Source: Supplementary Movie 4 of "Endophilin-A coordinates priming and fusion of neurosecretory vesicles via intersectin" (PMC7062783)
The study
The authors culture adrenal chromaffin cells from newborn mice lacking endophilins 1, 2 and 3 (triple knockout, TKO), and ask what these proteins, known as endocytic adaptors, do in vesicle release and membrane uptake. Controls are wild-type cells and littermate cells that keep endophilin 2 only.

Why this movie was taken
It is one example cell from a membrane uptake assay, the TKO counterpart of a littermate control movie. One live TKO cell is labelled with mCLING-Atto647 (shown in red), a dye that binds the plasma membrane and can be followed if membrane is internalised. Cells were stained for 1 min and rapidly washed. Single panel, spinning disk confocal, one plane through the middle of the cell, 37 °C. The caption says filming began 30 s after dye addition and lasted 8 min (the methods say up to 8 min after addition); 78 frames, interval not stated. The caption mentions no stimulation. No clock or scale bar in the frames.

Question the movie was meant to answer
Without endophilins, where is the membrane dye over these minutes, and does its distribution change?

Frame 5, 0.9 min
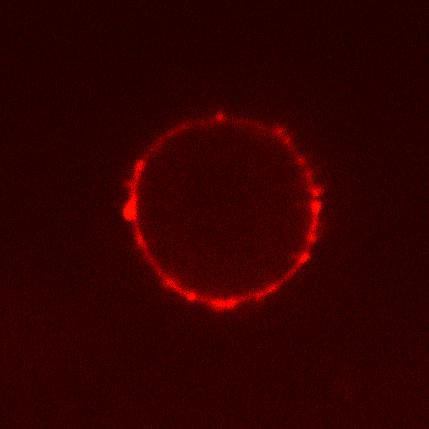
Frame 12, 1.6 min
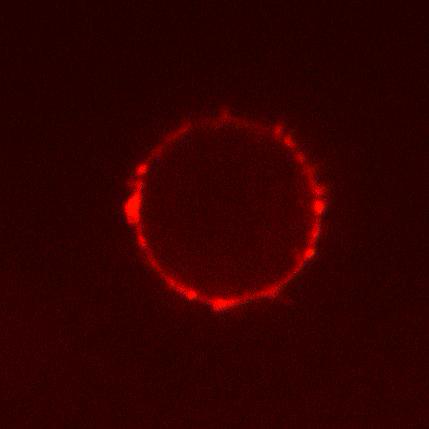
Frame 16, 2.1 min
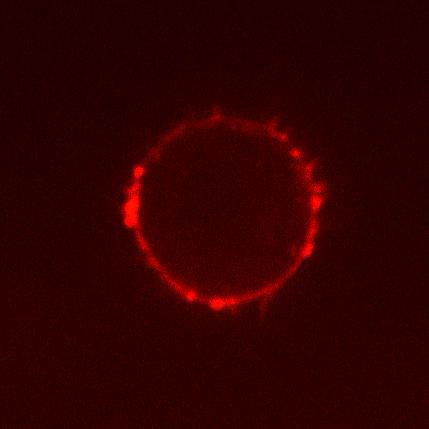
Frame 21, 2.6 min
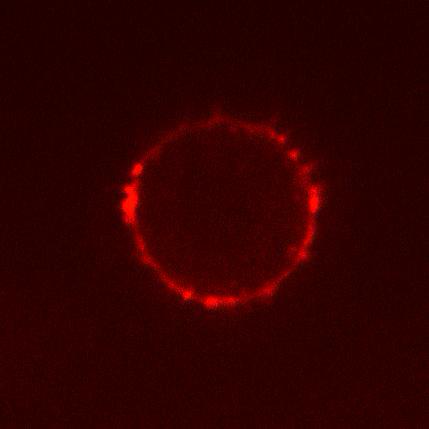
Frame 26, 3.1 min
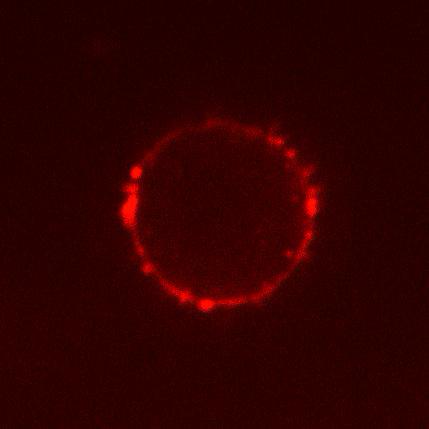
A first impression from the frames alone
One membrane site seems to run the same sequence twice: a surface bead, then a compact inner spot as the bead fades. Seen: an early rim bead grows an inward tail (about 0.9 to 2.1 min). By 3.0 to 4.0 min a compact inner spot remains while the bead flattens into the rim. The spot is nearly lost by about 6.3 min. Around 7.0 to 7.4 min a bead with a faint inner spot is present at the same place, and by 7.6 to 8.0 min the spot is compact and the bead has faded. Inference: the site may be a preferred spot for invagination, where membrane stored in a surface fold is drawn inward and then stalls in the cortex. The alternative is a single structure leaving and re-entering the plane beside an unrelated bead. The notes treat the spot's return mainly as a focus question and do not point out that a bead accompanies the spot both times.

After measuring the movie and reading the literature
Membrane spot fades and returns beside surface bead
At one place in one endophilin-less cell, a bright dot just under the surface brightens twice as a neighbouring surface bead fades, but the dot never moves inward, and a single structure slipping in and out of the imaged slice is a likelier, though untested, cause than membrane being swallowed twice.

The test that would decide this, depth imaging, does not exist for this cell. The nearest substitute, asking whether the whole cell goes back to an earlier focus, came out against the simplest form of my explanation. The case is one site in one cell.

What is seen. A chromaffin cell without endophilins, coated with a membrane dye, has a bright bead at its lower right rim and a dot about 10 pixels inside it. Both are real. As the bead falls from 87 to 26, the dot rises from 48 to 68 (frames 13-30). The dot then dims sharply at frames 53-55, a weaker bead appears, and as that falls from 49 to 12 the dot rises again from 41 to 83. So the late half of the first reader's sequence occurs twice. The first decline is inverse on every line tried (rho -0.51 to -0.74); the second is weaker (-0.23 to -0.48).

What fails. The dot does not follow the bead at the outset: a tail is there by frame 3-5 and brightens with it. The second bead is a different kind of signal, reaching 9-14 pixels outside the cell like the root of a protrusion. Membrane drawn inward should move inward, yet the dot stays about 77-81 pixels from the cell centre in both episodes. In the second exchange the surface loses about four times what the dot gains.

What is inferred. I favour one structure at a fixed place leaving the thin optical slice locally and re-entering (about 50%). It keeps its position, looks wider when dimmest (4.25 against 3.0 and 2.8 pixels), and fades as the fitted radius rises (rho -0.51). Against it, the rest of the cell does not revert, the loss is abrupt, width is barely changed in the first dim frames, and an unrelated dot should not mirror the bead twice. A connected fold that tilts would mirror it (about 25%). Repeated invagination is about 12%. All mechanisms are untested.

How ordinary it is. Dots that vanish and return are common: 11 of 60 sites in four movies. Doing so inversely with a bead is 1 of 14 here and 0 of 46 elsewhere, by a threshold set afterwards. With a single TKO movie, nothing can be said about endophilin.

Source and literature. The paper shows stills and counts dots per plane (Fig. 5, Suppl. Fig. 5) and follows no site. The nearest paper opened, PMC9237132, already describes lingering membrane profiles in chromaffin cells. What is left is one unexplained exchange, worth a z-stack and little more.

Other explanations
1. One connected fold (inner tip, rim bead, outer protrusion on nearly one radial line) that tilts or bends, so different parts are in plane: about 25%. For: inverse bead and spot twice; bead and outer signal co-vary (rho +0.74); faint streak between spot and rim at f55-59. Against: bead at 25 deg, spot at 27.5-29 deg, so alignment is loose. Connection untested.

2. Preferred site invaginating twice, membrane drawn inward and stalled (first reader): about 12%. For: bead falls as spot gains both times. Against: no inward motion; spot present before bead 1 declines; signal not balanced in the second (rim plus outside lose about 6,800 units, spot gains about 1,700; dye could also spread along the membrane). Needs pore or coat markers.

3. Two vesicles arriving in turn at one cortical place: about 8%. For: spots come and go elsewhere. Against: identical position, residual signal.

4. Noise, bleaching or compression: about 5%. Against: contrast 83-90, noise of the scan about 2.6 on its own scale; bleaching cannot restore a spot.

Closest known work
Nearest: PMC9237132 (opened, passages). In chromaffin cells, flat membrane becomes Lambda and Omega profiles, many of which stay at the plasma membrane and can close at a later depolarisation. Same: long-lived membrane profiles in the same cell type. Differs: stimulated cells, resolved profiles. Left as new: only the inverse bead-spot exchange at one site, mechanism unknown.

PMC11166961 (opened, passages): preformed Omega profiles, about 200-1500 nm, in resting chromaffin cells. Same: persistent membrane spots. Differs: imaged at the cell bottom with pore markers.

Not opened, abstract only: PMC4161027 (stalled pits in epsin triple-knockout cells); PMC2731173 (coated pits and plaques). Shin et al. 2021, Neuron (preformed Omega closure), cited in the opened papers, not read.

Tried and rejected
Whole-field focus change and return: similarity matrices without the site; rejected as a full explanation.

Purely unrelated bead and spot: weakened, because a per-episode test found handover 1 inverse on every line tried. My earlier view that only the later part shows exchange was wrong.

Uniqueness by a revisit score at every angle: not unique, 93-97 deg scores higher (0.31-0.36 against 0.27-0.29), with no inner spot taking part by eye. Uniqueness by on-off-on plus inverse bead: 1 of 60 sites, post hoc threshold.

Line dependence: the all-frame correlation across angles varies (-0.60 at 28 deg, -0.17 at 30), as does f25-53 (-0.64 to +0.28).

First control unrolling lost the cell early and was discarded; redone in checks. Movie 2 sites have low contrast (noise 0.46, peaks 3-20, stimulated cell), so its zero counts for less.

